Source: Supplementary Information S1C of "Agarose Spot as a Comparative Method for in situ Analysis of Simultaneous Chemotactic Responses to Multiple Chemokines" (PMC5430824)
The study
The authors set drops of agarose gel, with or without a chemokine, on a glass-bottomed dish, cover them with medium containing suspended human cancer cells, and assess how the cells move relative to the spots and what receptor antagonists do.

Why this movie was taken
It is an example of time-lapse tracking in the assay. Human prostate cancer PC-3 cells are plated around an agarose spot containing CCL21, a ligand of the receptor CCR7. No fluorescent marker is described for this movie; the image is greyscale, single panel. The long curved line is presumably the spot edge, with the spot at upper right. Coloured lines are tracks of individual cells made with ImageJ Manual Tracking; the colours appear only to tell cells apart. This is probably the version tracking ten randomly selected cells from the spot edge (S1A-C are not captioned separately). Images every 5 min; printed clock 04:00 to 19:00, read as h:min. No scale bar.

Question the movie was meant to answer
How do cells at the edge of the CCL21 spot move over time, in distance, speed and direction?

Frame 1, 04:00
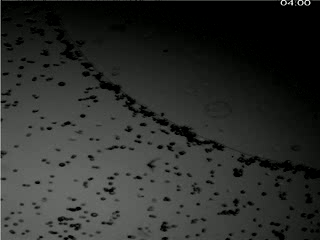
PC-3 prostate cancer cells have settled on the glass around an agarose spot loaded with CCL21, which should diffuse out of the gel and form a gradient that is steepest near its edge. In other cells, CCL21 binding to CCR7 activates Gi proteins, and the signalling that follows biases actin-driven protrusion toward the higher concentration, while adhesions and myosin contraction move the cell body. A responding cell at the rim could therefore squeeze between gel and glass and crawl into the spot. Tracking will test whether edge cells do this, how fast and how directly; random crawling would also displace them, but without a shared heading.

At 04:00, probably four hours after plating, the PC-3 cells form a dense, clumped band along the outside of the spot boundary. More cells lie scattered singly or in small groups across the open glass. The lit part of the spot holds only a few faint shapes that I cannot confirm as cells, and its deeper part is still too dark to judge. Few cells have obviously spread or polarised: the frame looks stretched along one axis, since rounded marks in the gel measure about 1.6 times longer than wide, so mild elongation along that axis is not polarity. The crowded rim is not yet evidence of chemotaxis, because suspended cells may simply have collected against the gel's edge as they settled. No tracks have been drawn, so this is the starting position.

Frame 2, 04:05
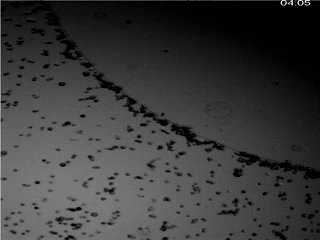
The PC-3 cells have made no clear advance into the CCL21 spot in these five minutes. The rim band still lies along the outside of the boundary, and most scattered cells hold their places, so they are probably already attached to the glass. That is expected even if CCR7 signalling is active: cancer cells crawling on flat surfaces typically cover about a micrometre per minute or less, so one interval would carry them only a fraction of a cell length. A heading will have to be read from many such steps.

Over the spot, a few faint blurred shapes have gone or changed place, faster than any cell crawls, so they are probably unattached cells or debris floating above the gel. Dark specks now visible deeper in are a different matter: that region was almost black at 04:00 and has only now been lit, so they were probably there already and are not arrivals. Neither should be counted as invaders. The overall brightening is a change in illumination and says nothing about the cells.

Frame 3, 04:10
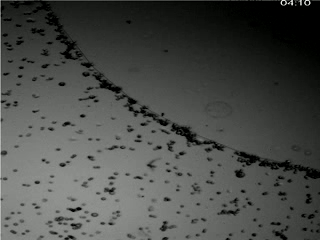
The PC-3 cells still show no collective move toward the CCL21. The rim band keeps its outline along the gel edge, and the one small dark body just inside the boundary has not gone deeper. A few cells on the open glass, and a compact clump just outside the rim, have shifted by about a cell width or less with no shared heading. That fits cells testing their footing through brief protrusions and weak adhesions, or being nudged by the medium, and neither requires CCR7 signalling.

The dark specks deep over the spot have held position since 04:05, as fixed debris on or in the gel would. Nearer the rim, a small speck inside the spot looks more elongated, which could be a cell spreading but might equally be a focus change. Faint out-of-focus shapes still come and go there, probably floating material, so none counts as invasion.

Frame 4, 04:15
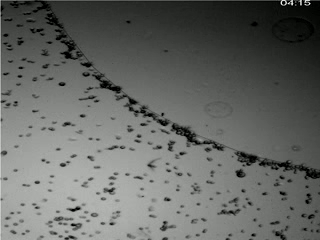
The PC-3 cells stay put over this interval: the rim band, the loose clusters and most single cells on the open glass keep their places and shapes, and the small dark body just inside the boundary has not advanced. The slight shifts seen at 04:10 have not grown into travel, so those cells were probably settling or making brief, unproductive protrusions. A CCL21 gradient may already be present, but crawling also needs firm adhesions to the glass and a stable front-rear polarity, and the still-compact cells may not have established these yet. Equally, they may simply be moving too slowly to show in five minutes.

Over the spot, the faint shape near the rim that had looked elongated is now a blurred ring, which argues against my suggestion of a spreading cell and favours a focus change or floating material. A dark speck and a large ring deeper in are too far from the rim to be crawling arrivals, and brighter illumination may simply have revealed them.

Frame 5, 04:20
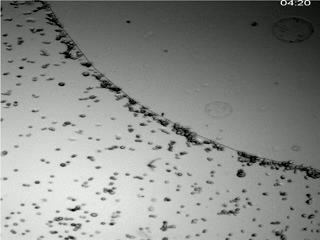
The PC-3 cells still have not begun net travel. On the open glass, singles, pairs and small clusters keep the same neighbours and spacing as at 04:15, and along the gel the crowded rim band and the small dark body just inside the boundary stay where they were. Such steady spacing suggests that most of these cells are already held to the glass, since loose cells would probably be jostled by the medium. If so, weak attachment is a less likely reason for the stillness than I implied earlier. More probably the cells have yet to build a lasting front and rear, or they crawl too slowly to register in five minutes. Neither possibility shows whether CCR7 is sensing CCL21.

Some cells look slightly thinner or paler, but the field has brightened again, so I would not call this spreading. Over the spot, the dark specks and large rings are fixed, while the blurred ring near the rim has faded, further evidence against a spreading cell there.

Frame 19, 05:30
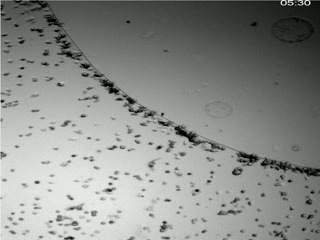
The PC-3 cells are shifting locally rather than travelling toward the CCL21. Over 70 minutes, crawling steadily at about a micrometre per minute would have carried a cell several body lengths, yet most singles on the open glass stay put or move about a cell width, with no shared heading. Five-minute sampling therefore no longer explains the stillness: these cells either crawl much more slowly or keep reversing, as they would without a stable front.

At the rim, the cells gradually draw into darker, more compact clumps, some with ragged outlines, and part of the band ends up slightly farther from the gel edge. Probably neighbours are gripping one another through cell-cell adhesions and contracting, which could compete with forward protrusion, though overlap and focus may exaggerate the compaction. The small dark body just inside the boundary is still fixed, so it may be trapped debris, and no cell visibly crosses. This neither shows nor excludes CCR7 signalling.

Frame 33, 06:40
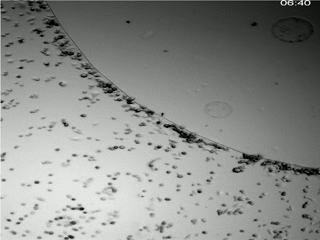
The PC-3 cells along the rim keep rearranging within the crowd without entering the CCL21 spot. Midway along the arc, neighbouring clumps draw apart, opening a gap by about 06:05 that persists with one compact cell left in it, while the large clump beside it holds its place along the edge. This looks like local contraction and exchange of partners: cells probably pull on their neighbours where cell-cell grip exceeds their hold on the glass, though slow crawling along the edge could do the same.

On the open glass just outside, an elongated, branched group resolves into darker, rounder cells, so some have probably retracted their protrusions rather than built a lasting front; rounding before division is possible, but no division is visible. Elsewhere a dark cluster becomes paler and looser, so compaction is not universal. Most single cells shift little and share no heading. The small body inside the boundary remains fixed, still favouring debris over an invading cell.

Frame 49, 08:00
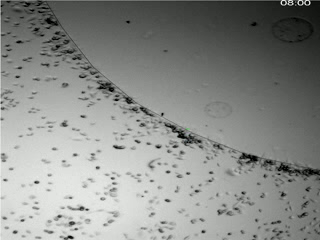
The PC-3 rim cells are loosening from their clumps, and the first may now be reaching under the CCL21 gel. Along the upper arc, the crowded band opens into more separate, elongated cells. Midway along, the thin strand trailing from the large clump breaks into individual cells, while the clump's core stays dense but becomes more ragged. Probably cell-glass adhesion and actin-driven spreading are gaining on the cell-cell grip I suggested earlier, freeing cells to polarise.

By 08:00 the first track mark sits at the boundary beside that clump, and faint, thin shapes extend just inside the edge farther along the arc. These could be leading protrusions or flattened cells entering the gel-glass gap, but one short mark gives no reliable speed or heading, and crowding could push cells inward without CCR7 sensing.

A dark cluster just outside the rim blurs from about 07:05, so it probably lifted from the glass rather than crawled. Cells farther out still share no heading.

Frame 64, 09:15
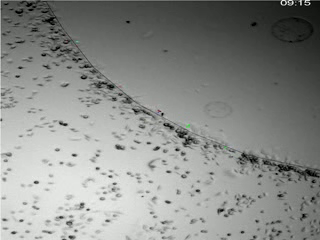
The PC-3 cells are now entering the gel-glass gap at several places along the rim, which strengthens the 08:00 suggestion of invasion. Faint, thin shapes become more numerous just inside the boundary, beside the large clump and farther along the lower arc, while fine processes cross the edge midway. These cells have probably flattened under the agarose, pushing actin-rich fronts forward and anchoring them to the glass, while the dense clumps behind them stay put.

Entry is staggered and slow. The first tracked cell gains only about a cell width, mostly by 08:40, then its marks bunch together, as if it pauses or probes. Further tracks begin from about 08:50, one beside the still-fixed dark body, others well apart along the arc.

Inward movement at separate sites, with no matching drift on the open glass, fits steep CCL21 near the edge acting through CCR7. Crowding could also favour entry, and marking cells as they enter would select for inward starts.

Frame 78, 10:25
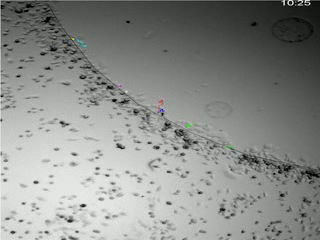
The PC-3 cells keep entering the gel-glass gap, but the tracked ones do not hold a straight course up the presumed CCL21 gradient. The cell beside the fixed dark body moves inward a few cell widths until about 09:40, then hooks sideways and doubles back. Its neighbour lingers near the entry point, and the first tracked cell stays bunched. On the upper arc two cells now travel close together: one that had been still until 09:40 moves mostly along the inside of the edge, while a second, tracked from about 09:50, heads obliquely inward just ahead of it. Probably their fronts are unstable, or CCL21 varies little once they are under the gel; confinement may also steer them.

Thin cells multiply along the inside of the lower arc faster than before, and new tracks start at the rim, so entry is spreading from single cells to a wider front there.

Midway along, a strand of rim cells peels away from the edge around 09:50, bending outward, then loosens into separate cells. The abruptness suggests adhesion failure and recoil under contraction rather than crawling, so not every rim cell is being drawn inward.

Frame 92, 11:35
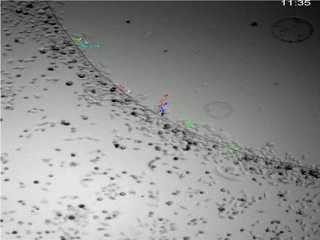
The PC-3 cells under the gel are now gaining ground into the CCL21 spot, so the doubling back at 10:25 looks like a pause rather than a lost heading. The cell beside the fixed dark body resumes moving inward by about 10:50, and its lingering neighbour follows, mainly after 11:10. On the upper arc, the leading cell extends its track several cell widths into the spot and a later entrant also heads in, while the cell that had kept close behind the leader now lingers. Probably some actin-rich fronts have become steadier, as CCR7 sensing would favour.

Progress remains uneven: two cells on the middle arc barely advance, the first tracked cell gains little, and one on the lower arc moves obliquely along the edge. Crowding behind the cells or confinement under the gel could still explain some of this inward bias.

The large rim clump continues to break into separate cells, and the crowd loosens in both directions: more thin cells line the inside of the lower arc, while the band outside the edge also grows wider onto the glass. Part of the entry may therefore be simple dispersal of a crowd rather than attraction. Farther out, a compact pair draws apart, but cells still show no shared heading.

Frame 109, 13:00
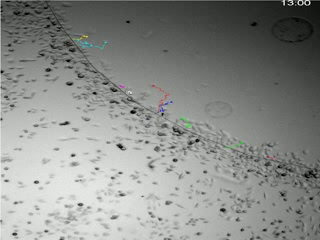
The PC-3 cells under the gel are still crawling, but their headings diverge, so my 11:35 suggestion of steadier fronts was too general. The cell from beside the fixed dark body pauses until about 12:05, then turns and runs roughly parallel to the rim, and the first tracked cell also shifts partly along it. Along such paths CCL21 should change little, so they may be crawling without strong gradient guidance: perhaps the gradient is shallow there, or gel confinement steers them. CCR7 desensitisation is a weaker explanation, because in other systems CCL21 recruits little arrestin and internalises little CCR7, unlike CCL19 (PMC6753178, PMC12807514).

Others still gain depth. Three upper-arc cells edge inward, the leader with a kink; the dark body's neighbour moves obliquely inward, and the longest-tracked lower-arc cell now turns more directly inward. Two cells on the middle arc hardly move, so how firmly each cell polarises or adheres probably matters too.

Most entry is by untracked cells: thin cells fill the inside of the lower arc more densely than anywhere else, and a new track starts there around 12:20 and runs mostly along the edge. On the open glass, a dark cluster disperses into paler separate cells while a nearby pair stays compact, and cells there still lack a shared heading.

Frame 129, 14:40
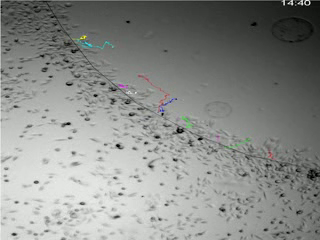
The PC-3 cells under the gel keep crawling, with some holding a course far better than others. The cell from beside the fixed dark body advances about another two cell lengths, with a short pause around 14:00, but still roughly parallel to the rim. That shows a lasting front without a clear climb toward higher CCL21, so persistence alone is not evidence of CCR7 guidance.

Other cells do gain depth. The dark body's neighbour and two lower-arc cells move obliquely inward, and one of these had earlier run along the edge. The upper-arc leader bends but also goes deeper, while another there doubles back over its own marks. On the middle arc, one nearly stalled cell finally advances about a cell length; its neighbour shuttles back and forth.

A new lower-arc track appears at the edge about 13:45, lingers, then heads inward after about 14:15. Untracked cells advance too, so that the invading layer becomes denser along the whole arc and deeper along the lower part. The rim crowd looks thinner and more elongated overall, but one clump tightens by 14:25, so cell-cell grip probably still holds some back. Open-glass cells still share no heading.

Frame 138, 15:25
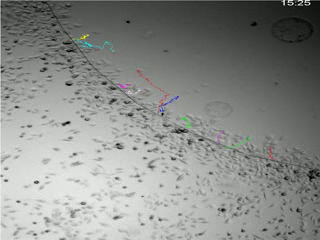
The PC-3 cells under the gel make mostly small inward gains, but their courses remain individual. Both middle-arc cells, including the one that had been shuttling, advance about a cell length, so their earlier stalling was not permanent. The newest lower-arc cell moves steadily inward, its neighbours gain a little, and one bends from an oblique path to a more directly inward one. The long runner near the dark body slows and turns slightly inward, its marks bunching. The upper-arc leader instead turns back obliquely toward the rim, while the first tracked cell hardly moves. This mixture fits a weak CCR7 bias acting on unstable fronts, though pressure from following cells could also favour inward steps.

At the rim, a compact dark clump flattens and stretches along the edge from about 14:50, and a smaller dark body nearby becomes ragged by 15:10. Probably cell-glass spreading is again overcoming cell-cell grip, so the tightening noted at 14:40 does not reflect a general trend. Open-glass cells still share no heading.

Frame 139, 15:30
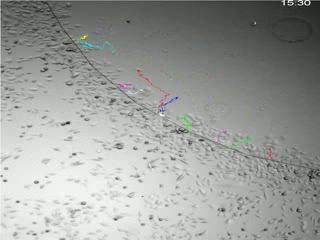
The PC-3 cells make almost no net progress in these five minutes: the rim crowd, the invaders under the gel and the open-glass cells keep their places. Among the tracked cells, only one on the lower arc clearly steps, by less than a cell width and sideways along the rim rather than deeper. A single sidestep is ordinary for a crawling cell whose front is wavering and says little about CCR7 guidance.

The abrupt change in appearance is almost certainly a focus shift, because cells across the whole field alter together without moving. Many dark bodies now show dark rims with paler centres, as rounded, thick cells would, and the large rim clump resolves into several outlines. The fixed body inside the boundary turns bright, as does a speck deep in the spot, which supports its being refractile debris. Since focus alone can change darkness this much, my earlier readings of clumps compacting or flattening are less secure where they relied on shading rather than movement.

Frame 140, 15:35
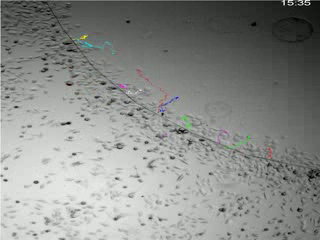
The PC-3 cells again make almost no net progress in five minutes. Neighbours along the rim, under the gel and on the open glass keep their spacing, and no tracked cell clearly gains depth in the CCL21 spot. The upper-arc leader may edge slightly back toward the rim, but by too little to call a turn. Such short stillness is normal for slow crawlers between protrusion, adhesion and rear retraction, and does not show that CCR7 guidance has stopped.

The fixed body inside the boundary and the speck deep in the spot flip from bright back to dark without moving, confirming the 15:30 focus shift and further supporting refractile debris. A bright speck on the open glass likewise gives way to a dark curved shape, so I would not read that as a cell suddenly bending or contracting. Thick, rounded cells still stand out among thinner, elongated ones, so spreading probably remains uneven; some could be preparing to divide, but no division is visible.

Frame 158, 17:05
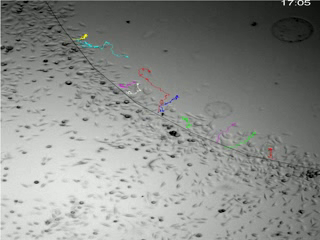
The PC-3 cells under the gel are reorienting without stopping, and most of the turns regain depth in the CCL21 spot. The long runner that had moved parallel to the rim hooks round from about 16:20 and heads obliquely inward. The upper-arc leader's turn toward the rim proves temporary, as it resumes a shallow inward course. One middle-arc cell advances while its neighbour loops back along the edge, and their tracks converge. Two lower-arc cells climb steadily; four others barely advance. Curved turns suggest that the front is re-steered while polarity persists, as CCR7 guidance could do, but random turning or contact between cells would look similar.

At the rim, the large clump stays elongated until 16:50, then draws into a compact dark mass slightly farther from the edge by 17:05. Neighbours do not darken alike, so focus alone is unlikely; probably its gel-side adhesions released under contraction. On the open glass, a rounded cell trails a long thin process, perhaps a slow-retracting tail or aligned neighbours.

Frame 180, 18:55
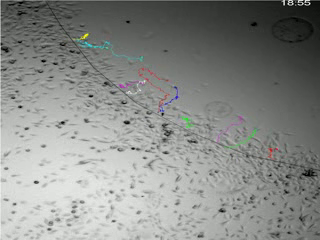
The PC-3 cells under the gel keep steering individually, and most gains into the CCL21 spot come in short bursts. The dark body's neighbour pauses until about 18:00, then turns and advances obliquely inward by 18:35; one lower-arc cell gains depth mainly before 18:00, then bends back. The upper-arc leader continues obliquely inward, and the cell that had long lingered behind it now follows almost over the leader's old path, as a delayed but similar heading. The converging middle-arc pair makes small gains. The long runner travels mostly parallel to the rim yet drifts slightly deeper, so the depth it gained in its 17:05 turn is kept. Probably CCR7 biases fronts weakly, leaving much direction to chance and confinement; a path already opened under the gel could also guide a follower.

At the rim, the large clump loosens and by 18:55 has become a ragged column of distinct cells extending away from the edge. Its earlier compaction was therefore reversible, probably as cell-glass traction again overcame cell-cell grip. On the open glass, two rounded neighbours draw together by 18:20, which resembles division but is not.

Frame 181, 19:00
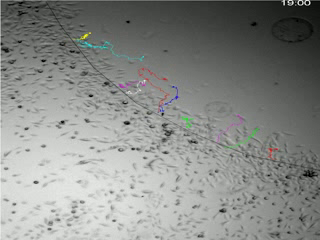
The PC-3 cells finish the recording still crawling in small, unaligned steps. The first tracked cell, long nearly stalled, extends its track slightly inward and the upper-arc leader barely gains. The long runner and the dark body's neighbour edge slightly back or sideways, and one lower-arc cell continues its bend mostly along the rim. At the edge, the ragged column of loosened cells holds its shape, and open-glass cells keep their spacing. Such differing steps are expected if each cell renews its own front.

Over the whole recording, all eleven tracked cells end inside the spot, from about one to about four cell lengths deep, with very different pauses and straightness. Entry after hours of delay, with no matching drift on open glass, fits a CCR7 bias acting near the spot. But the rim crowd has also spread outward onto the glass, so dispersal from crowding must contribute to some of the movement, and confinement and tracking only cells that entered could exaggerate the inward bias. A CCL21-free spot or a CCR7 antagonist would be needed to separate these, and this movie shows neither.

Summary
PC-3 cells must attach, spread and polarise before they can squeeze between gel and glass. CCL21 diffusing from the spot may bias that crawling through CCR7. From 04:00 to about 06:40, compact cells crowd the rim and mostly rearrange locally. By 08:00 some clumps loosen and thin cells may be reaching under the edge, and by 09:15 cells are entering at several places. Entry is heaviest from about 10:00 to 13:00, mostly by untracked cells, and new tracks start until about 13:45. Under the gel, cells pause, turn and double back, yet all eleven tracked cells end inside the spot. Meanwhile the rim crowd also broadens outward onto the glass, so it disperses in both directions. By 15:30 most visible cells on both sides are elongated, and by 19:00 many untracked cells occupy the gel-glass gap, especially along the lower arc. Some rim clumps tighten and loosen again, suggesting a shifting balance between cell-cell grip and traction on the glass. Open-glass cells spread without a shared drift toward the spot.

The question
The movie answers this partly. Edge cells enter after hours of delay, then move slowly and intermittently, with a net inward bias but divergent headings; compare 05:30, 10:25, 15:30 and 19:00. The frame looks stretched about 1.6-fold along one axis; allowing for that, the upper-arc leader ends roughly six cell lengths from its entry point and four deep. The long runner covers about ten lengths along a hooked path but ends only about four from its start, nearly as deep as the leader; the first tracked cell gains barely one or two. Average speeds run from about a fifth of a cell length per hour to about one; without a scale bar I cannot give absolute values. In a companion movie of the same field, ten cells tracked on open glass end within about two cell lengths of their start after 15 hours, with mixed headings. Border cells heading into a spot while remote cells wander was also reported for endothelial cells around agarose spots loaded with vesicles (PMC10605981). Tracks start near entry, so they favour inward movement, and without a CCL21-free spot or CCR7 antagonist the bias cannot be assigned to CCL21.

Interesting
First, entry begins as rim clumps loosen and cells elongate, and the crowd spreads outward over the same hours. Spreading and release from neighbours may limit invasion more than CCL21 sensing does. I am moderately confident of the timing, but not the cause. Adding CCL21 to already spread cells, or blocking cell-cell adhesion, should shorten the delay if this is right.

Second, cells fill the gap more densely and deeply along the lower arc than elsewhere, although cell cover just outside the edge is similar along the whole arc. Crowding alone is therefore a poor explanation; the gel may lift more there, or CCL21 may differ. I am fairly sure of the pattern, less of the reason. Varying plating density and imaging the gap height, with and without CCL21, would separate these.

Third, the long runner moves for hours mostly parallel to the rim, at almost constant depth from about 11:35 to 14:40, before drifting deeper, so persistence and gradient climbing can separate. This could reflect a shallow gradient or gel confinement; CCR7 desensitisation is less likely, because CCL21 internalises little CCR7 in T cells (PMC12807514). It is one cell, so confidence is low. Fluorescent CCL21, a front-polarity reporter and tracking of all entrants would test it.

